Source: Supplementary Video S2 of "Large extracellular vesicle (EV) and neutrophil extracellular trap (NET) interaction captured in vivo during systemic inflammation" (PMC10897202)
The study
The authors use spinning disk confocal intravital microscopy in living, anaesthetised C57BL/6J mice to study large EVs and neutrophil extracellular traps in blood vessels of the cremaster muscle and liver during endotoxemia.

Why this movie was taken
It looks at neutrophils and neutrophil-derived EVs in cremaster muscle vessels. Mice were imaged 8 h after intraperitoneal LPS (1 mg/kg). Red is a PE-conjugated anti-Ly6G antibody injected through the jugular vein; it labels both neutrophils and the EVs derived from them, so size separates the two: the authors count structures up to 3 µm as single EVs. Yellow arrows mark example EVs. The opening view shows red over a grey tissue image (grey channel not described), with a yellow box; later yellow-bordered views on black appear to be enlargements. Recordings were at 20x for about 10-15 min each; enlarged fragments are slowed 4 times. The frame interval is not stated and no clock is visible. Scale bar 50 µm.

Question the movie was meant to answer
Where are the small Ly6G-positive objects relative to the vessel wall and cells, and how, if at all, does their position change over time?

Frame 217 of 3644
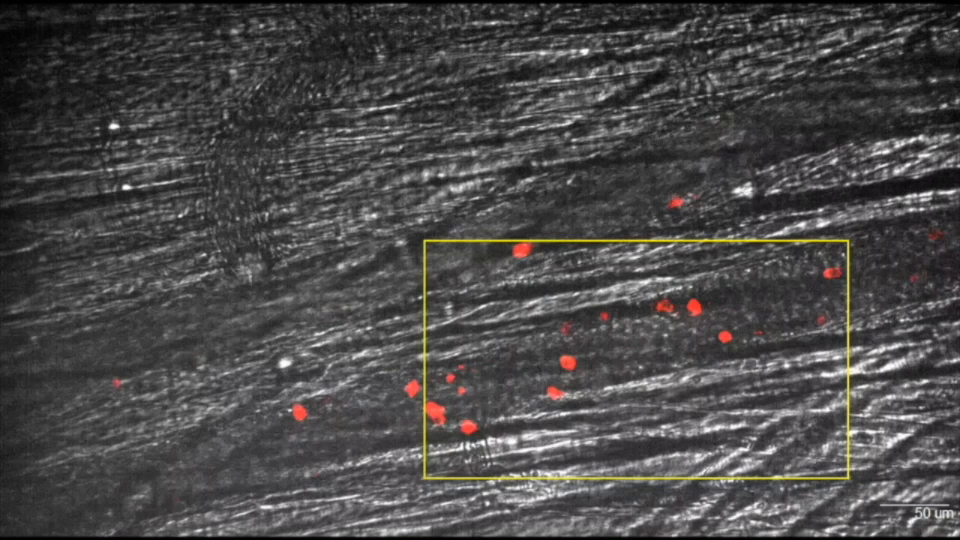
The system is a blood vessel, probably a venule, in the mouse cremaster, a thin sheet of skeletal muscle. It appears as a broad, finely granular band between striated muscle fibres, and the grain is probably flowing blood cells. In such venules, endothelium activated by LPS generally captures neutrophils through selectins, then holds them through integrins binding ICAM-1. Adherent neutrophils can crawl, leave the vessel or shed membrane as large EVs. Because anti-Ly6G marks the neutrophil surface, it also marks vesicles carrying that membrane, and only size separates the two. The movie asks whether these fragments stay attached to wall or cells, or travel with the blood.

Eight hours after LPS, the vessel already holds many neutrophils: about a dozen Ly6G-positive bodies roughly 10 µm across lie scattered along it, several of them clustered near one margin. Among them are smaller, often dimmer Ly6G-positive objects, a few close to the 3 µm limit for single EVs. Some near the cluster could be fragments shed locally, but they could equally have arrived in the blood, and the dimmer ones may be neutrophils partly out of focus. One still frame cannot tell firm adhesion from slow rolling, or show which objects lie against the wall rather than above or below the lumen.

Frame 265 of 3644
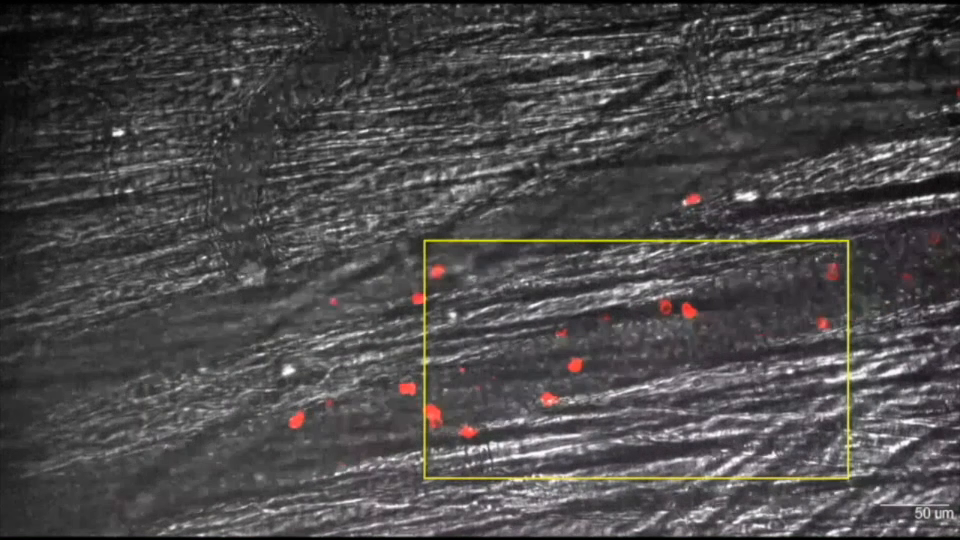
Most of the neutrophils in this vessel are firmly held. About nine bodies, including the cluster at the margin, stay within roughly one cell diameter of where they were, with only small shifts or shape changes that could be slow crawling. Against this fixed set, what looks like a single neutrophil travels down the vessel along the lower margin, past the adherent cells and the cluster, in steps of several cell diameters between views. That suggests rolling, with selectin bonds continually forming and breaking, though identity between views is inferred.

The small Ly6G-positive objects behave in both ways. One near the 3 µm limit stays put in the lumen's projection above the cluster throughout, so it is probably tethered to wall or to something unlabelled. Two beside it disappear early, and another appears downstream, lingers briefly and is lost, as expected if they detach or drift out of focus. No shedding is seen.

My first note treated the field as one vessel; neutrophils changing between views above the intervening muscle fibres suggest a second, parallel one.

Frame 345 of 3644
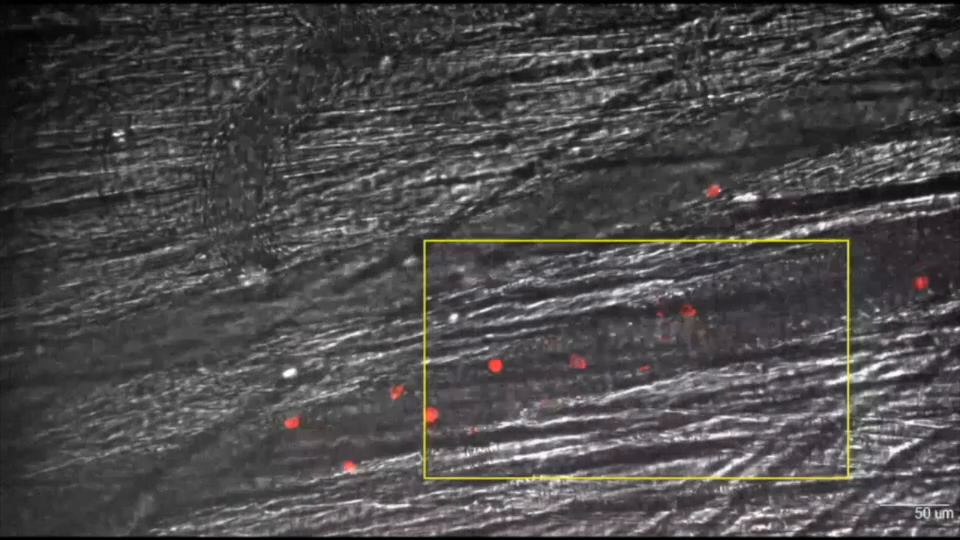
Two modes of neutrophil traffic now separate clearly. A core of adherent cells, including one in the cluster, holds position, while other neutrophils pass them in steps of roughly six cell diameters between views, always toward the cluster if identities are matched correctly. One appears to pause beside an adherent neutrophil for two views and then is gone, as expected when rolling bonds briefly hold but integrins do not secure arrest. In the parallel vessel, a neutrophil advances steadily by more than one cell diameter along the muscle border, opposite to that traffic, while nearby tissue stays still: probably integrin-dependent crawling.

Several adherent neutrophils dim in place, two almost to faint remnants. They may have shifted in depth or partly detached, but gradual loss of label in cells that stay put is also expected from photobleaching; shedding cannot be inferred.

The small object I called tethered becomes too dim to follow in this wide field. Its last visible positions have not moved, so it is probably fading in place like the held cells rather than detaching. New small Ly6G-positive objects, some elongated, mostly show in single views, consistent with carriage by blood.

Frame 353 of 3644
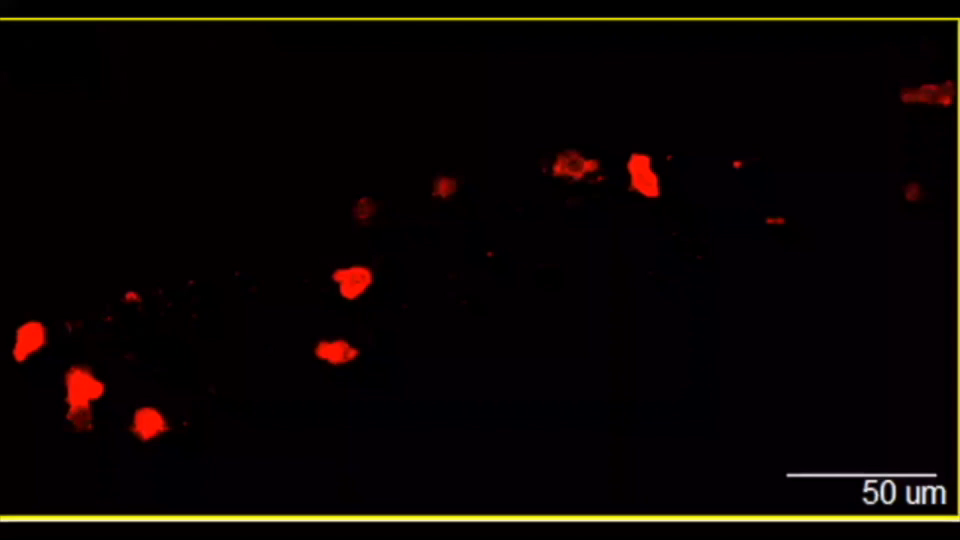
The view has switched to an enlargement of the boxed vessel segment. Its cell arrangement matches the opening of the overview, so it replays the recording just seen from the start, and differences from the last overview are not arrivals or departures.

Neutrophils here show several surface-label patterns. Most are saturated, compact or slightly elongated bodies 10–15 µm long. One has a bright, irregular rim around a dim centre, as expected when a confocal section cuts through a cell labelled on its membrane by anti-Ly6G.

Several Ly6G-positive objects now fall within EV size: one about 2 µm lies in open lumen, another about 3 µm lies beyond the elongated neutrophil, and a speck sits just beside the rimmed cell. Faint specks also form a loose row, probably along the vessel margin, so my overview notes likely missed small EVs. The lumen object and the speck hold position, but too briefly to show tethering. The speck could be shed membrane or a cell extension; no release is seen.

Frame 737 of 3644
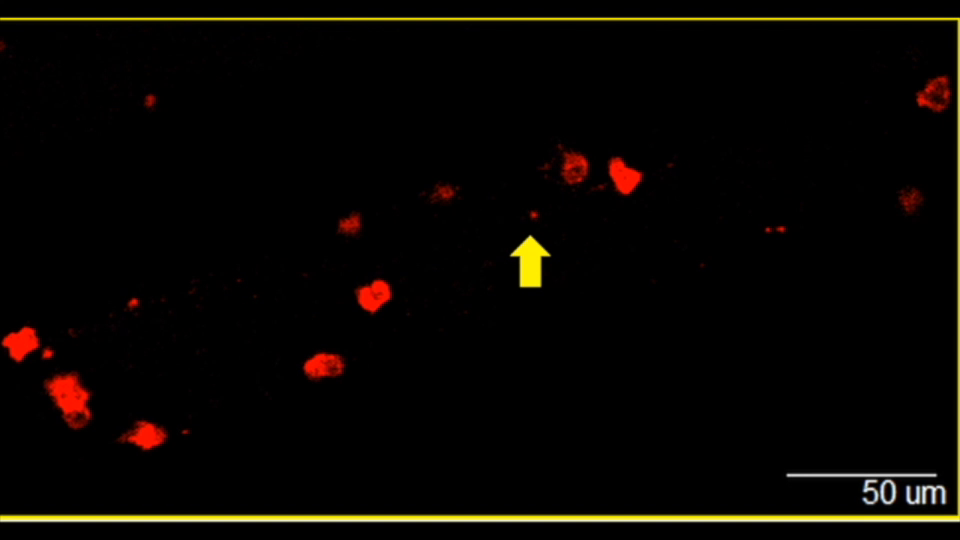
Ly6G-positive EVs in this vessel now separate into held and travelling populations, and the clearest traveller outruns the rolling neutrophils. Arrows mark EVs 2–3 µm across at three places, but they are probably different vesicles: the first two each vanish after one or two images, and the third enters later from upstream. It covers about 55–60 µm between successive images as it passes beneath the rimmed and compact neutrophils. Earlier, a round neutrophil crosses the whole segment in steps of about 10–30 µm per image, slower near the cluster, as repeated rolling bonds would give. The third EV is therefore closer to carriage by blood, with at most brief wall contact. A 4–5 µm object, above the EV cutoff, takes a similar route unevenly, about 15–60 µm per image.

By contrast, the paired specks, the margin row and the faint lumen speck hold position, strengthening the case for tethering. The 3 µm object beyond the elongated neutrophil vanished at once, so it was transient.

Adherent neutrophils change shape and shift only a few micrometres, as in slow crawling. The small object now beside one of them arrived from upstream within the last few images, so it was not shed there.

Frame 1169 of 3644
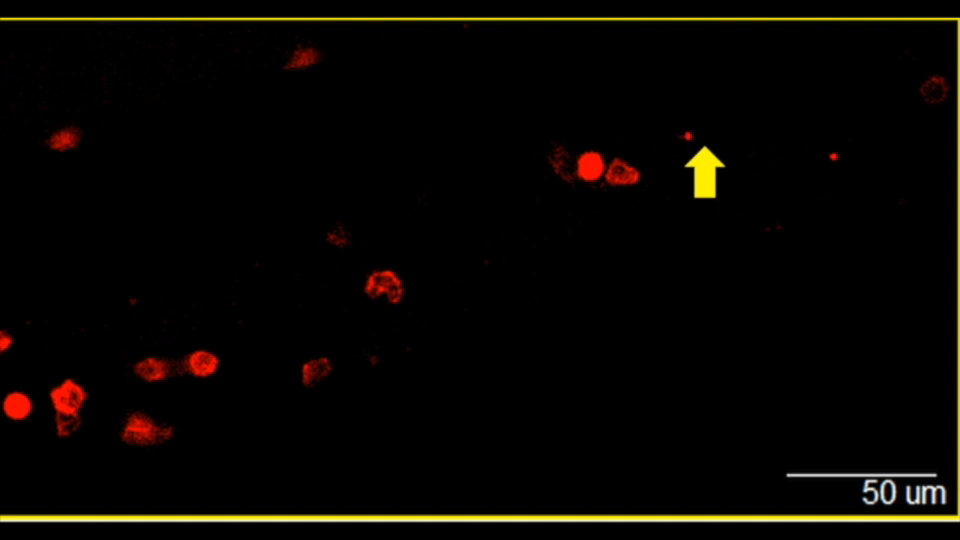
A marked Ly6G-positive EV, about 3 µm across, now travels far more slowly than the neutrophils. After one early step of about 12 µm it creeps only about 10 µm in all over the next dozen or so images, while rounded neutrophils pass in steps of about 10–25 µm per image, one of them directly against it without dislodging it. So slow a pace fits repeated brief bonds with the wall rather than free carriage by blood. It then either jumps about 20 µm or is replaced by newcomers, and is lost. Much later, two small EVs appear close together nearby and a further one upstream; after so long a gap these are probably new arrivals rather than the same EV.

Rolling neutrophils become more numerous, and one now sits between the rimmed and compact adherent cells, where contact may be slowing it.

The paired specks stay in place but fade along with the adherent neutrophils, while newcomers are bright. Photobleaching of long-illuminated anti-Ly6G is therefore likelier than the depth shift or detachment I suggested earlier, and the rims now emerging in held cells partly reflect reduced saturation. No shedding is seen.

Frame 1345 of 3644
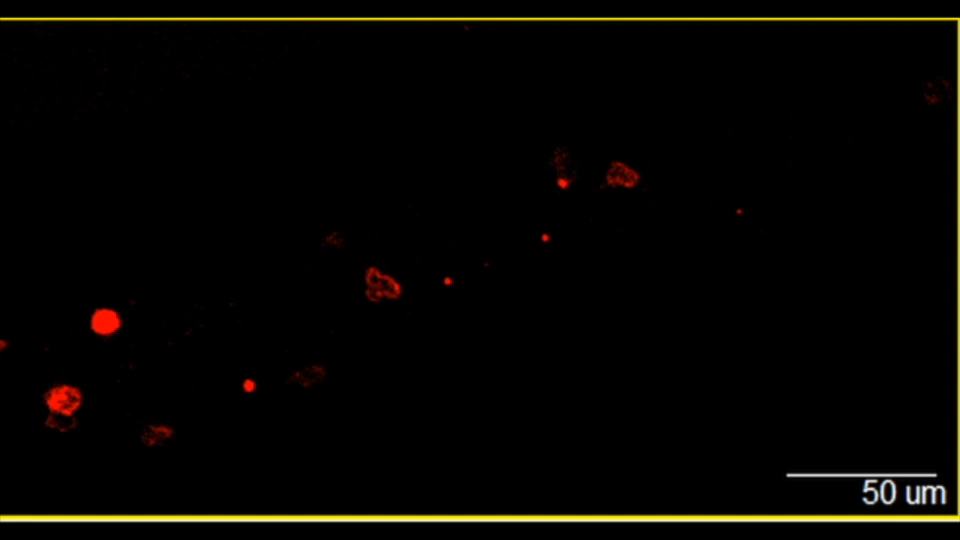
A rolling neutrophil pauses, then releases. The saturated cell between the two held neutrophils hardly moves for many images, then leaves in the same direction as earlier traffic, peaking near 23 µm per image and slowing to about 8–13. That supports my suggestion that contact was slowing it. As it leaves it slides over the lower edge of the dim neutrophil, and a bright Ly6G-positive object of 3–4 µm is exposed there and stays. That spot was empty before the cell crossed it, and the object is as bright as the newcomer while the held cell is dim, so the departing neutrophil probably left membrane behind or dropped an EV it was carrying. The separation itself is not resolved.

EVs again behave in distinct ways. One about 2 µm wide holds position throughout as faster objects pass, probably tethered. Another creeps 0–9 µm per image. In one image it trails a wavy strand almost back to its previous position, but another moving object in that image is doubled, so movement during exposure is likelier than a membrane tether. A body about 4 µm wide, above the EV cutoff, lingers for two or three images, then covers about 90 and 60 µm per image: a brief hold followed by carriage in blood.

The central held neutrophil becomes lobed without leaving.

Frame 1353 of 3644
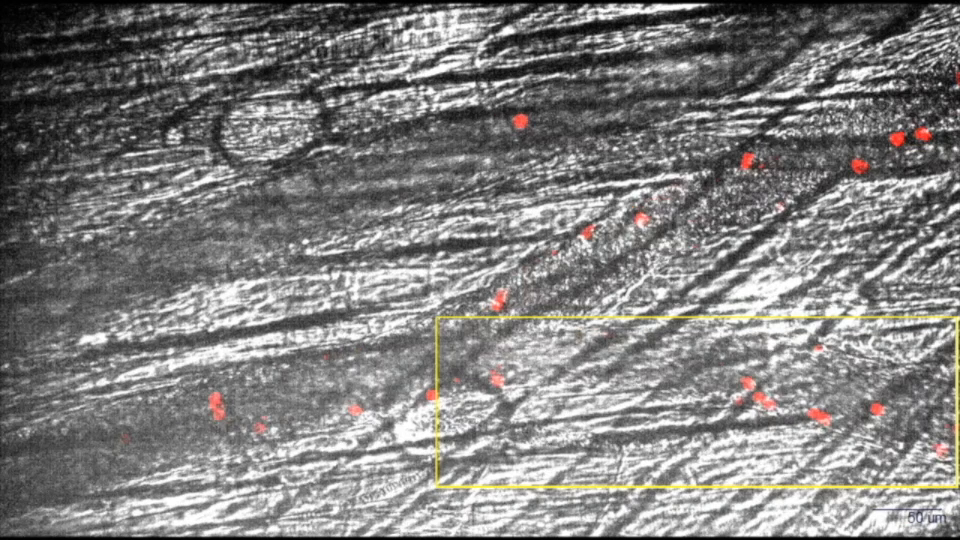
The view now pulls back from the dark enlargement to a wide field of cremaster with a differently shaped vessel network, probably another recording, so the differences are not arrivals or departures. Nothing moves appreciably in the brief moment shown, which is too short to separate adhesion from rolling.

LPS-driven neutrophil retention appears widespread here too. Roughly 18 Ly6G-positive bodies of neutrophil size are scattered along the granular, blood-filled vessels. Several in the diagonal vessel lie along its upper margin, as expected if activated endothelium is holding them. Others group closely in the boxed segment, where early adherent cells may slow later ones. One sits apart near the upper muscle fibres, either in a poorly resolved vessel or outside the blood; this view cannot decide.

Smaller Ly6G-positive objects, about 3–5 µm, lie near the diagonal vessel's margin, beside the boxed group and alone above it. Only the smallest approach EV size, and proximity to neutrophils does not show local shedding.

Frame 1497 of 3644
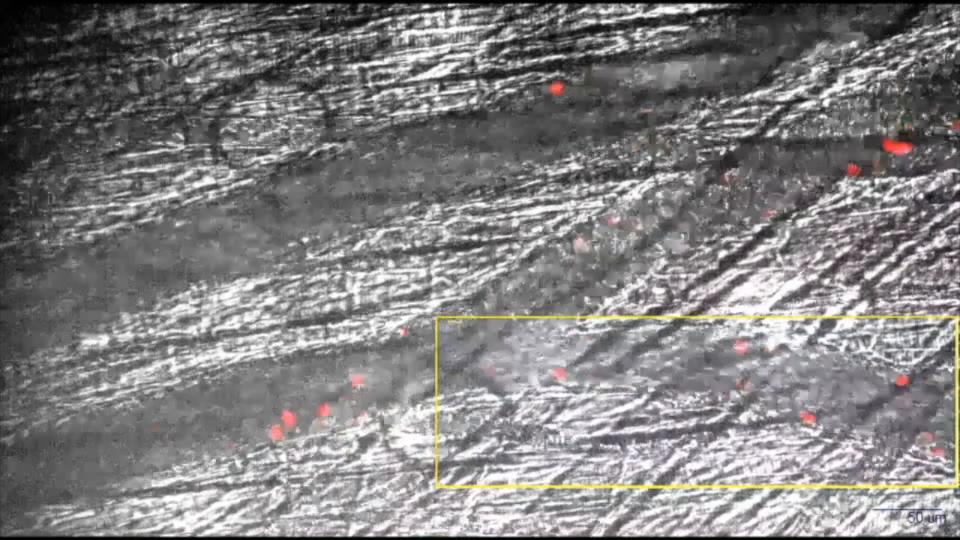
LPS-activated vessels here hold neutrophils in some segments and carry them in others. Four neutrophils along the diagonal vessel's upper margin barely move, so they are firmly adherent. They fade in place to faint remnants, but a bright pair further along this vessel's branch stays bright, sometimes touching. Uniform photobleaching cannot explain that alone; depth, focus or detachment may contribute.

In the boxed vessel most neutrophils change between views while at least one stays fixed, as expected of rolling past adherent cells. The group I suggested was slowing later arrivals disperses almost at once, so it was mostly passing traffic. The neutrophil I described as apart is gone almost immediately, and others appear only in isolated views in the same upper region; that suggests an upper vessel with fast traffic, but the cells cannot be matched well enough to give a speed.

Small Ly6G-positive objects, roughly 4–6 µm and thus above the EV cutoff, also persist: one at the diagonal vessel's lower margin, another near the boxed vessel's edge for about five views. A third appears between two adherent neutrophils and stays, probably tethered; no shedding is seen.

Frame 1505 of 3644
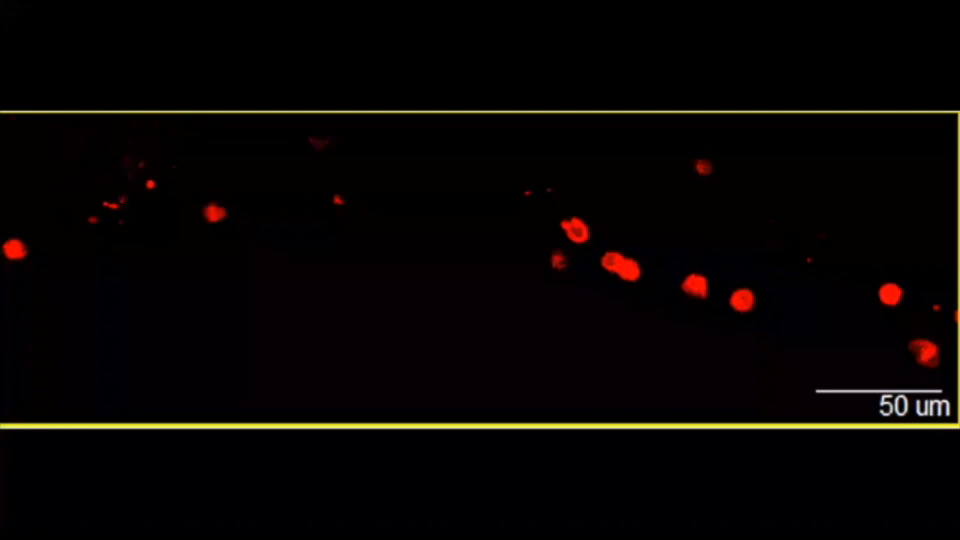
The view has switched to an enlargement of the boxed vessel that replays the recording from its start, so no arrivals or departures can be read from the change. The neutrophils fit the overview: six lie in a loose file that follows the vessel's lower margin, and three positions along that margin, plus one upstream, coincide with neutrophils seen there before. Those are probably adhesion sites, though one moment cannot exclude rolling. Two neutrophils in the file touch.

One neutrophil shows an Ly6G-bright rim with a side bulge of about 3–4 µm, which could be a forming bud, a short protrusion or an attached vesicle. No release is seen.

Several Ly6G-positive objects about 2 µm across, within EV size, lie apart from neutrophils, nearer mid-lumen. Toward the other end, four or five small objects, one thin and about 6 µm long, form a group. They may be membrane fragments, or pieces of a neutrophil largely out of focus. Whether any are held or travelling is not yet shown.

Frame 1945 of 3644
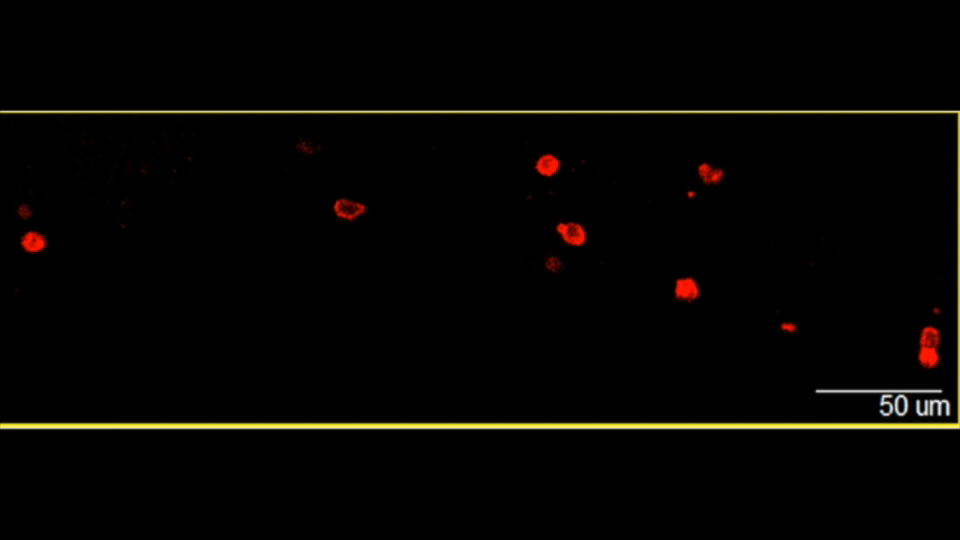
The vessel sorts its Ly6G-positive cargo into held, stop-and-go and passing populations, and EVs fall into all three. The first marked EV, a thin object 4–6 µm long beside two faint fixed specks, shifts only a few micrometres over several images and keeps its place while a neutrophil rolls across it. It is then gone from one image to the next, so it probably detached or left focus. The next marked EV creeps about 2–11 µm per image away from the far end before it is lost. Another object, 4–5 µm and so at or above the EV cutoff, covers about 20–26 µm per image, stops for several images, then moves on. That halting motion fits wall bonds repeatedly made and broken. The faint specks, a pair near the bulging neutrophil and one at the far end hold position, so these are probably tethered, and most are fading as they might with photobleaching.

The side bulge persists without release, favouring a stable protrusion or attached vesicle over a bud about to separate. Around this neutrophil several others crowd briefly, then disperse, probably rolling cells slowed there. At the far end, a second body now abuts an adherent neutrophil, perhaps captured there.

I overstated adhesion along the file: about half its neutrophils soon left.

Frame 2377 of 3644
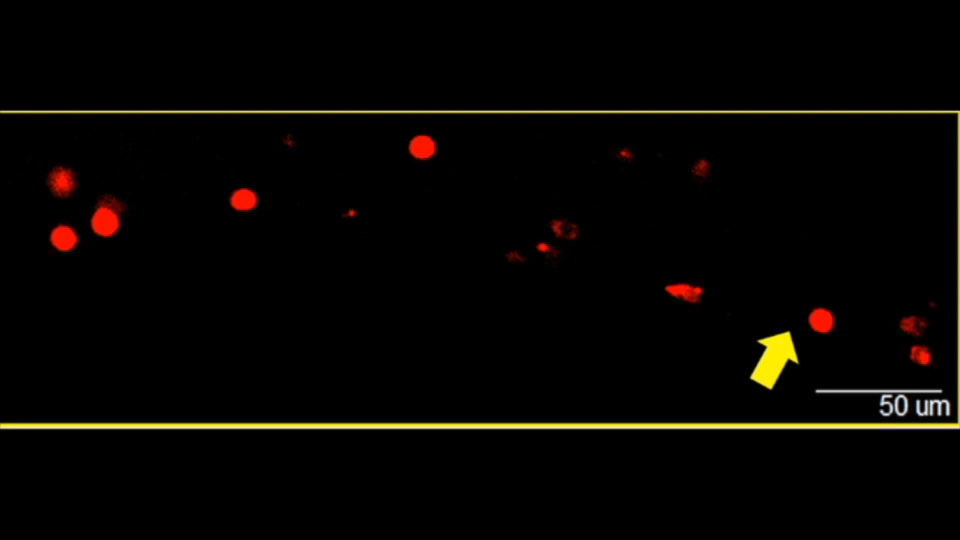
A neutrophil appears to pass from rolling to arrest. The rimmed cell covers about 9, 39, 28 and 11 µm between successive views, away from the far-end pair, then 5 µm or less. Integrin engagement would explain the braking. Meanwhile a compact held neutrophil stretches in place from about 9 to 15 µm, as expected of cytoskeletal polarisation before crawling. The far-end pair remains, supporting capture of the second cell.

Small Ly6G-positive objects near the EV limit brake too. One, 3–4 µm wide, slows from about 24 to 10 µm per image, then stops for several images; another slows from about 18 to 1–2 µm per image and almost stops. Progressive wall bonding would explain both. The newly marked object, thin and about 4–5 µm long, shows only briefly before a neutrophil rolls over the spot and it is gone, so it was dislodged, carried off or left focus.

Traffic then surges: about five bright, round neutrophils occupy each of the last two views. The side bulge blends into its fading cell, favouring a protrusion over an attached vesicle. A 4 µm object nearby is much brighter than that bleached cell and came from upstream, so it was not shed there.

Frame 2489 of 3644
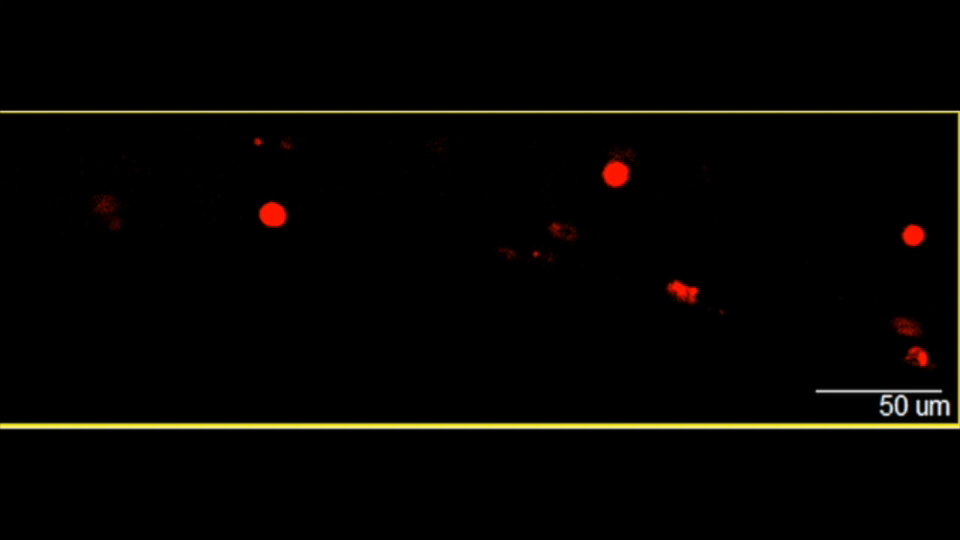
The neutrophils here are now clearly rolling, and some brake and recover. One leaves the far-end pair's vicinity and touches the stretched adherent neutrophil. It slows from about 23–27 to 8–10 µm between successive images as it passes toward the dim cells in mid-file, then regains about 22–26 µm. A second, on a separate track, keeps to about 13–22 µm per image, with no clear braking as it passes a faint held cell. Contact with adherent cells or denser selectin bonds could brake the first, but contact does not slow every cell. The surge I noted then thins to three bright neutrophils.

An elongated Ly6G-positive EV, 2–3 µm wide, had almost come to rest and now slips again in the same direction, more slowly and unevenly: roughly 5, 22, 12, 3 and 5 µm per view, while neutrophils overtake it. It fades before it is lost, so it probably detached or left focus. That stop-and-go motion suggests intermittent wall bonds rather than free carriage by blood.

The 4 µm object near the bulging neutrophil is gone by the next view, supporting transit rather than shedding. The adherent neutrophils otherwise hold.

